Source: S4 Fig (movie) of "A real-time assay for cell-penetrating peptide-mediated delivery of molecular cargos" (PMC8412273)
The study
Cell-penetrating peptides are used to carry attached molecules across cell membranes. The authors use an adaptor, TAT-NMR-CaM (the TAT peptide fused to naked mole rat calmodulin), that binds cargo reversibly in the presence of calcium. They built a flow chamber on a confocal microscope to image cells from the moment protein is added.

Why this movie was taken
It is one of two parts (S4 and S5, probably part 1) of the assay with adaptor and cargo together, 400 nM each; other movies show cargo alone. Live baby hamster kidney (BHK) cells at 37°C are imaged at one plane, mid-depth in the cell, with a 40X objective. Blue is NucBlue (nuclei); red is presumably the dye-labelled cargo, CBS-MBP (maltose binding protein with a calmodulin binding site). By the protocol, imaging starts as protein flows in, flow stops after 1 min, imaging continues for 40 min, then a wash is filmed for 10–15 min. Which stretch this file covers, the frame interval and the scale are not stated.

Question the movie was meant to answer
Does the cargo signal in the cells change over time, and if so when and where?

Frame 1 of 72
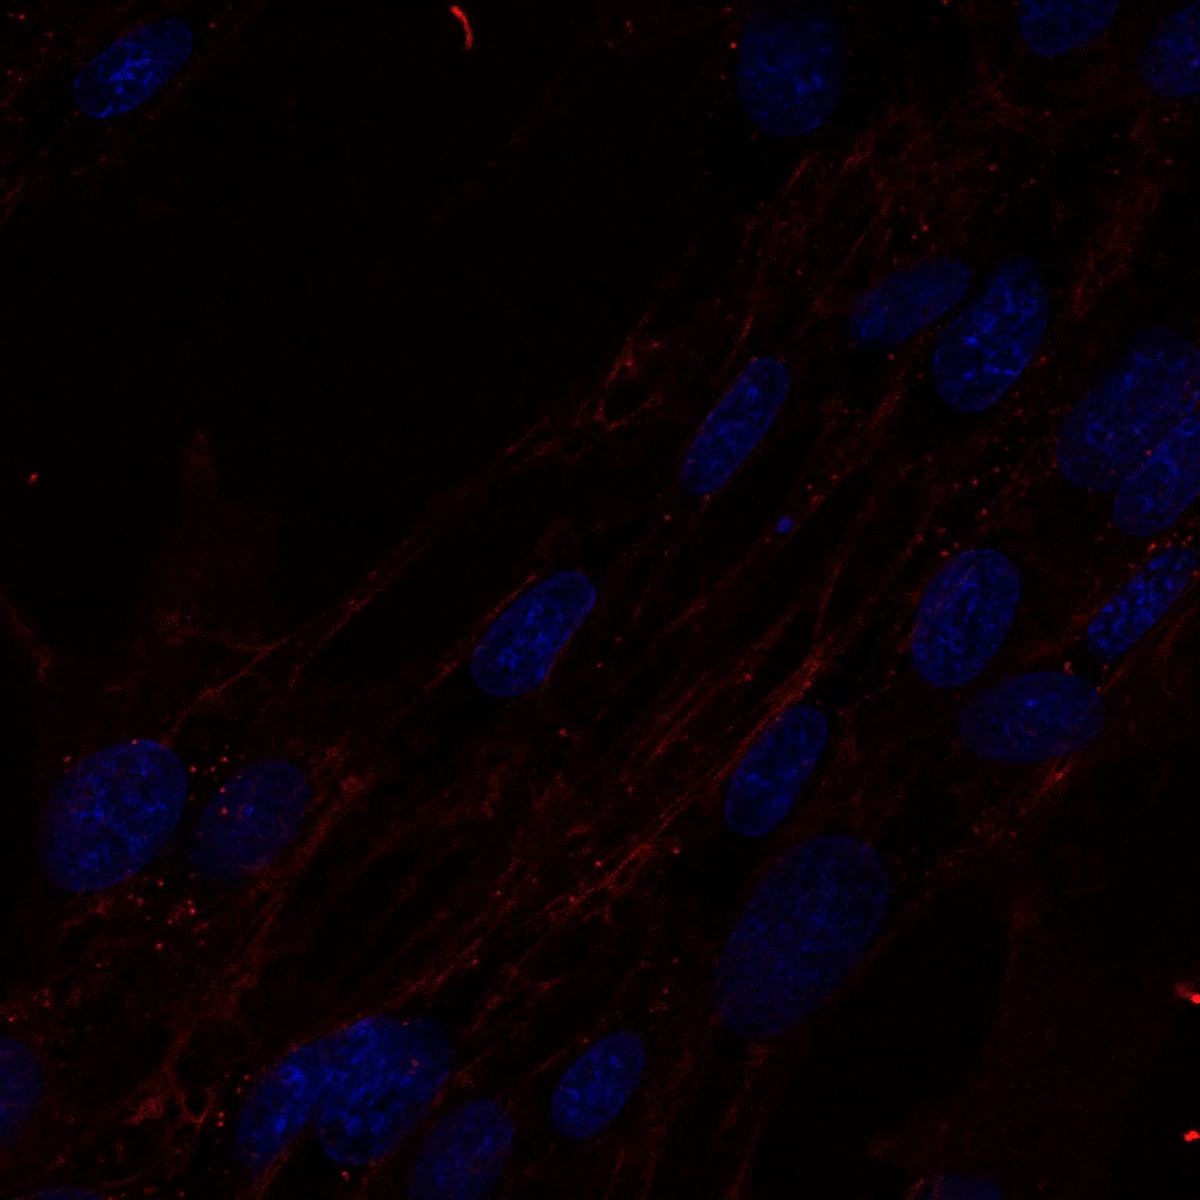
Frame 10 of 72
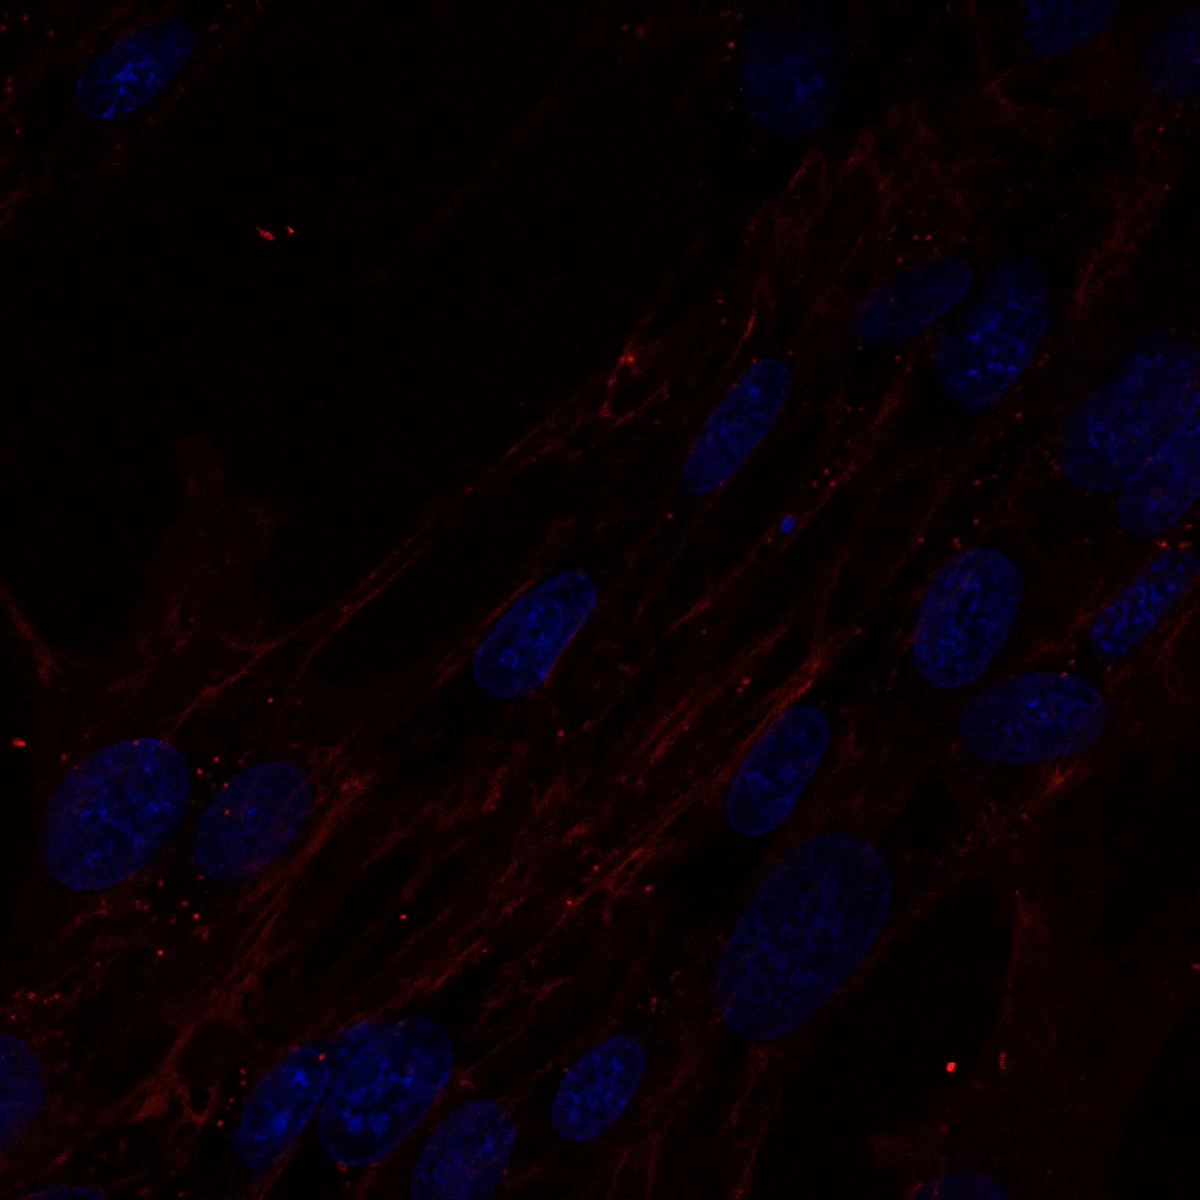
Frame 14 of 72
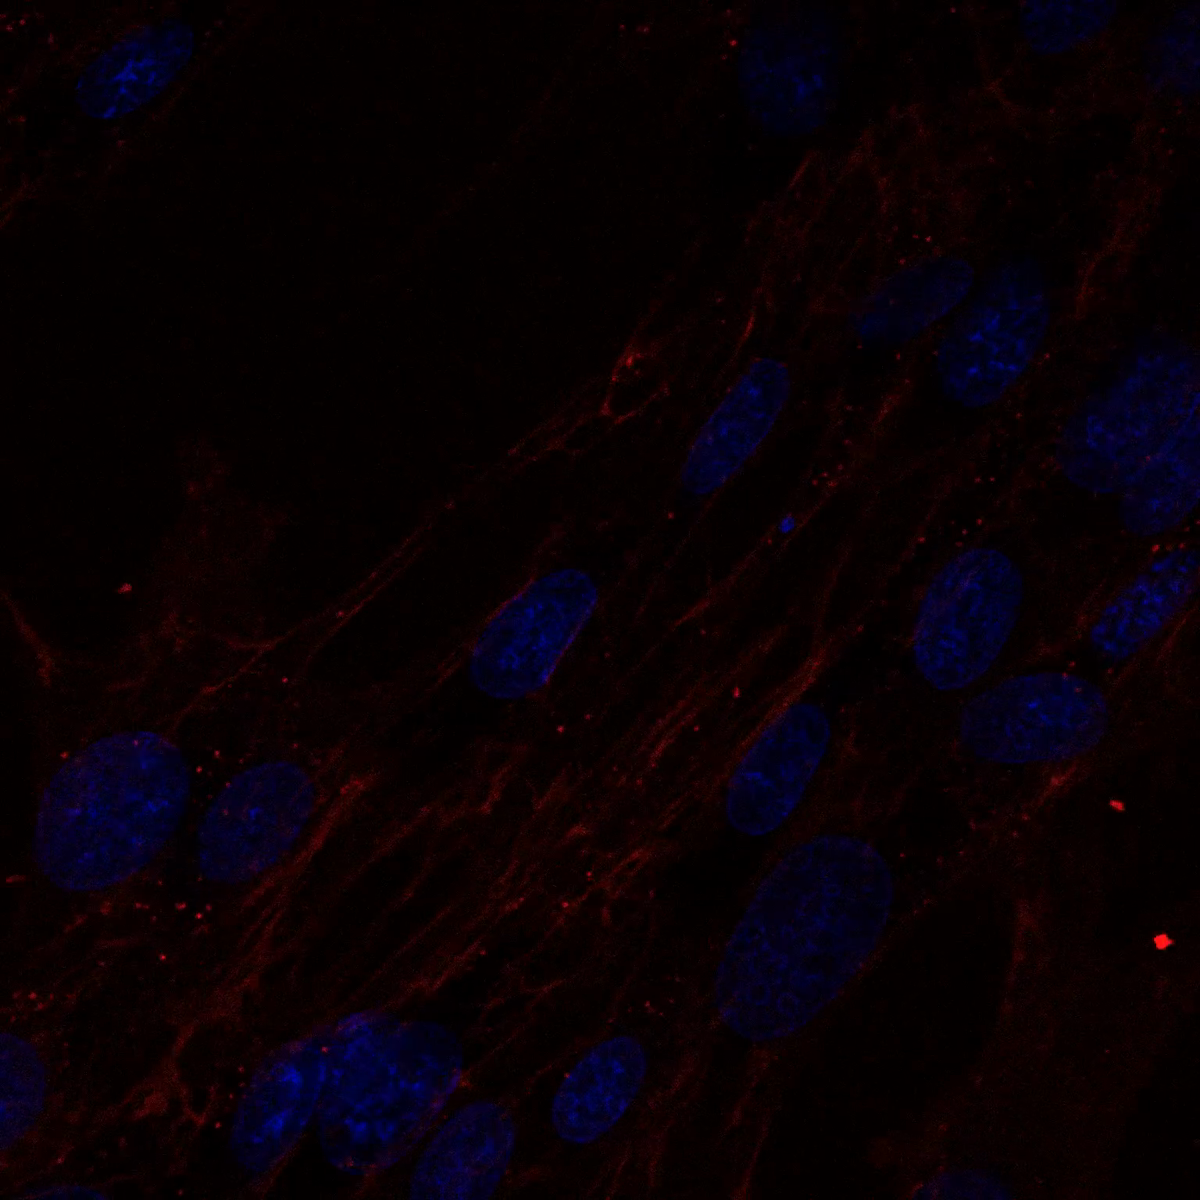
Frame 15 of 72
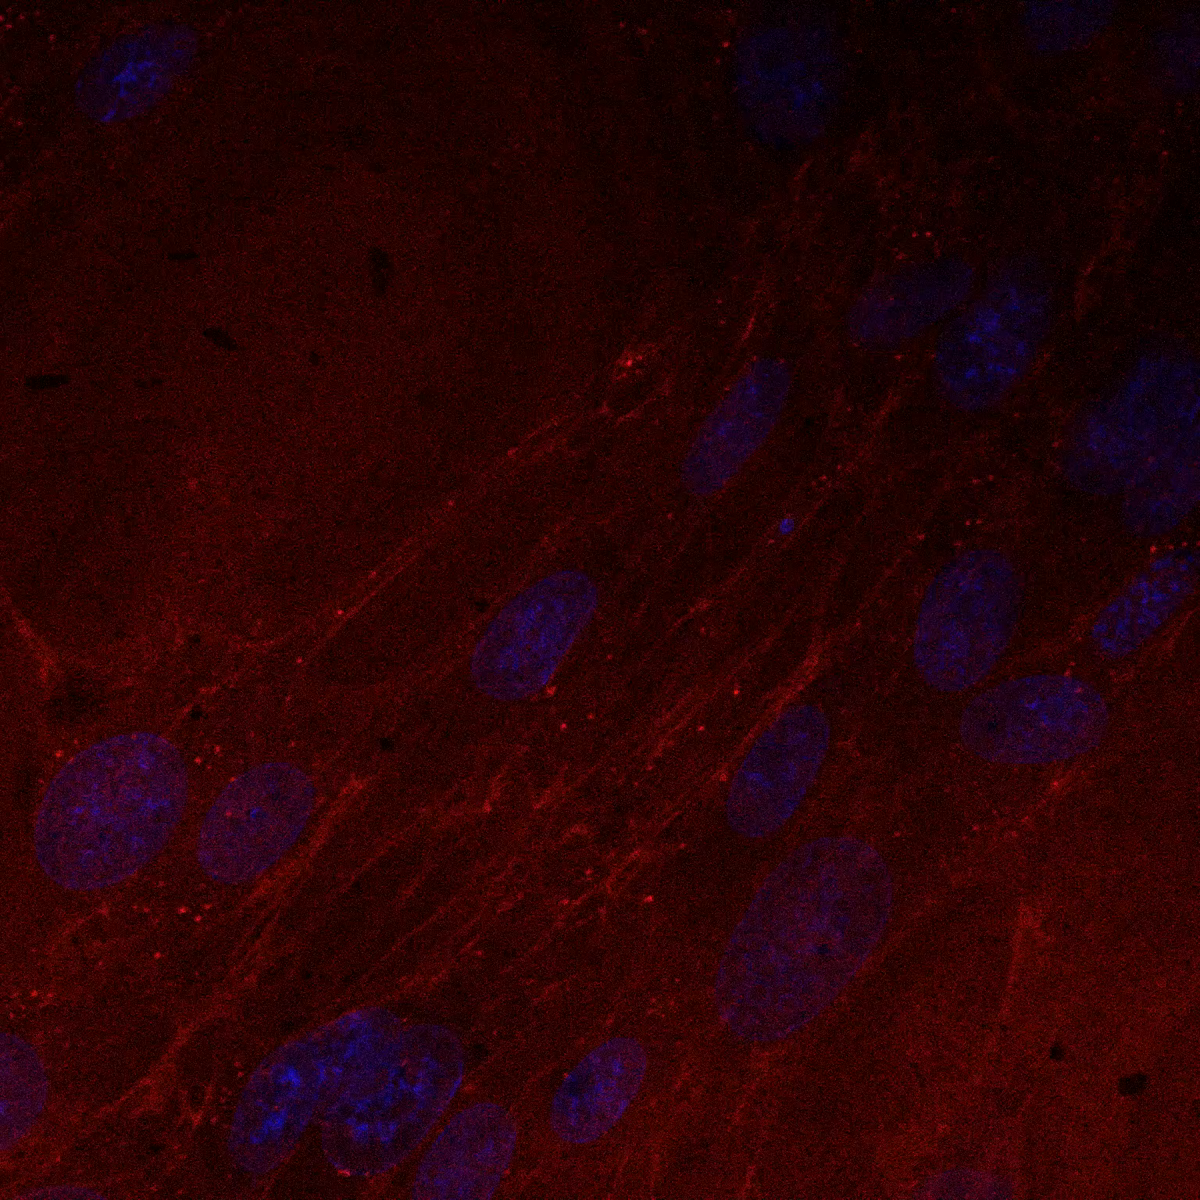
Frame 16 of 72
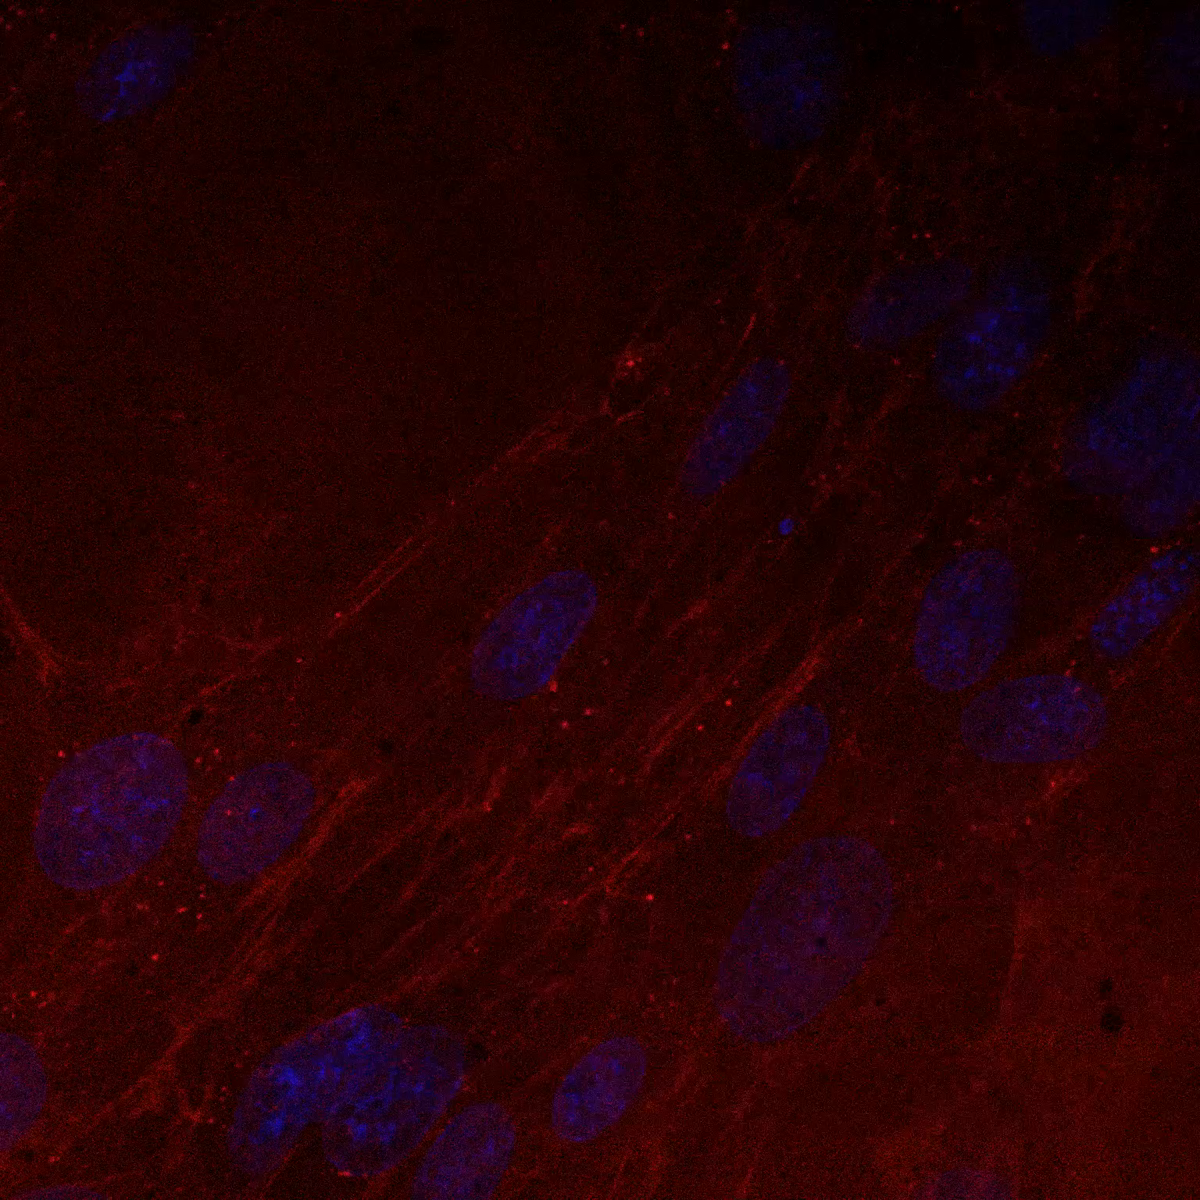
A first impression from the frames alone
Cells hold cargo on a fixed, fibre-like scaffold that survives the medium change and probably lies below the nuclei. Seen: the streaks keep their layout from the first to the last frame while the gaps darken. They stay sharp at frame 39 and after frame 52, when NucBlue dims in the upper nuclei. Established: TAT is strongly cationic and binds heparan sulfate. Inference: much of the signal that would be scored as delivered may be cargo bound to matrix fibrils, adhesions or basal membrane folds, and so be an external depot. A mid-depth plane and a plain wash cannot separate this from uptake.

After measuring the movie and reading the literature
Cargo first lines cell edges, not interiors
In the one filmed group of cells given dyed protein with its carrier, 30 of the first 33 long streaks lay along or between cells rather than deep inside them, so some signal counted as delivered may still be outside the cells.

No film here has a z-stack, surface quench, heparin or trypsin wash, or a matrix or endosome marker. Whether the streaks are outside cells, and what they bind, therefore stays untested. What can be measured is where and when they appear in one field with adaptor.

The streaks are real and last through the medium change, with line contrast late in S4 close to that at its start. They are not fixed: matched pieces move a median of 8.1 px and 82 of 243 pieces could not be matched. Nor do they seem to lie as a layer under the nuclei, since they cover about 2% of nuclear interiors and 8% of the surrounding ring. Those two parts of the first reader's idea are not supported.

The external idea gains support from S5, the earlier stretch of the same field. When dyed medium arrives, cell bodies show as dark shadows. At frames 31-50, 30 of 33 long lines are not deep in a shadow, and 13 of 15 nuclei have more line signal outside than inside the shadow around them, with none the reverse. The cargo-only film, at the same threshold, has no lines. Puncta follow: none at frame 60, 66 at frame 297. This order would be expected if cargo bound the surface first and was taken up later, but order alone does not prove that path.

Several results go against a strong claim. With a lower threshold, noise in the cargo-only film also avoids shadows, because dyed medium is brighter (0.228 against 0.570); some of the bias is technical. By frames 90-109 the outside preference has gone (0.503 against 0.528; 9 of 15 nuclei, 5 the reverse), and later more ridge pixels lie in the old shadows. Cell movement may explain this, or later lines may be internal. So the claim is for early streaks; the persistent S4 streaks could be either. The control is a single different, dimmer field.

I favour lateral membranes and overlapping cell edges. Heparan sulfate and matrix fibres are inferences.

The paper shows these streaks in Fig 4 and reads them as cytosolic delivery, trusting the mid-depth plane to exclude surface signal. Such a plane still cuts lateral membrane. Its pulse-chase plateau would also fit a surface store. The nearest paper, from the same group, later named surface staining as a feature of this cargo at high dose. What is left as new is the timing and border position in this one field: a caution for the assay rather than a new mechanism.

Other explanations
1. Tubular endosomes, mitochondria or cytoskeleton with internal cargo. For: outside preference lost by frames 90-109; lines follow cell axes. Against: earliest lines flank dark bodies (30 of 33 not deep) and precede puncta. About 0.2 for early streaks, 0.4 for S4 streaks. Untested: no markers.
2. Cytosolic cargo in thin processes (near the authors' reading). For: rising red in the shadow area. Against: elongated nucleus-containing areas stay dark between lines (by eye). About 0.15.
3. Dye in clefts without TAT. Against: 0 strength-matched lines in S6 from frame 31. S6 is one different, less crowded and dimmer field. About 0.05.
4. Filter or display artefact, bleed-through. For: S6 noise shows the same outside bias at a lower threshold. Against: matched threshold gives 0 lines; red near zero at S5 frame 1 with bright nuclei. Below 0.05 for the lines existing; partial for the size of the bias.
5. Matrix beneath cells. For: persistence. Against: sparse over nuclei, and it moves. About 0.1.

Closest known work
Nearest: PMC9720253 (passages read), same group, 2022: calls cell surface staining a characteristic of MBP-CBS at high complex concentration (1 uM, supercharged-GFP adaptor), with a wave of internalization at washing. Same: surface-held MBP cargo with a CPP-adaptor. Left as new: with TAT-NMR-CaM at 400 nM in one field, streaks at cell borders precede puncta, and streaks persist through the medium change.
PMC13354093 (passages read), 2026: surface loading of positive GFP cargos correlates with internalization. Different cargo.
PMC5335923 (passages read): TAT quantum dots cluster at heparan-sulfate sites on HeLa membranes; heparinase reduces it. No streaks, no adaptor.
PMC5446193 (passages read): earlier adaptor paper; only cargo without adaptor is called outside adherence.
PMC8801470 (abstract only): heparan sulfate in early fibronectin fibrils.
Searches for CPPs on matrix fibrils gave no direct match.

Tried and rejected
First shadow test with a simple ridge filter (34.5% in shadow at frames 40-50, null 55.6 +/- 4.0) set aside as main evidence because bright-medium noise biases it; replaced by long lines with a matched threshold in the control, which also shows that bias. Early whole-frame registration and blue-dot drift marker failed. Nucleus/streak co-motion clear only for a 1-2 px drift (dy rho 0.81), otherwise not. Puncta counts in S4 vary 28-109 with brightness and compression: no claim of a rise after washing. A check returned no output and was rewritten as checks. S7 unusable for faint signal.

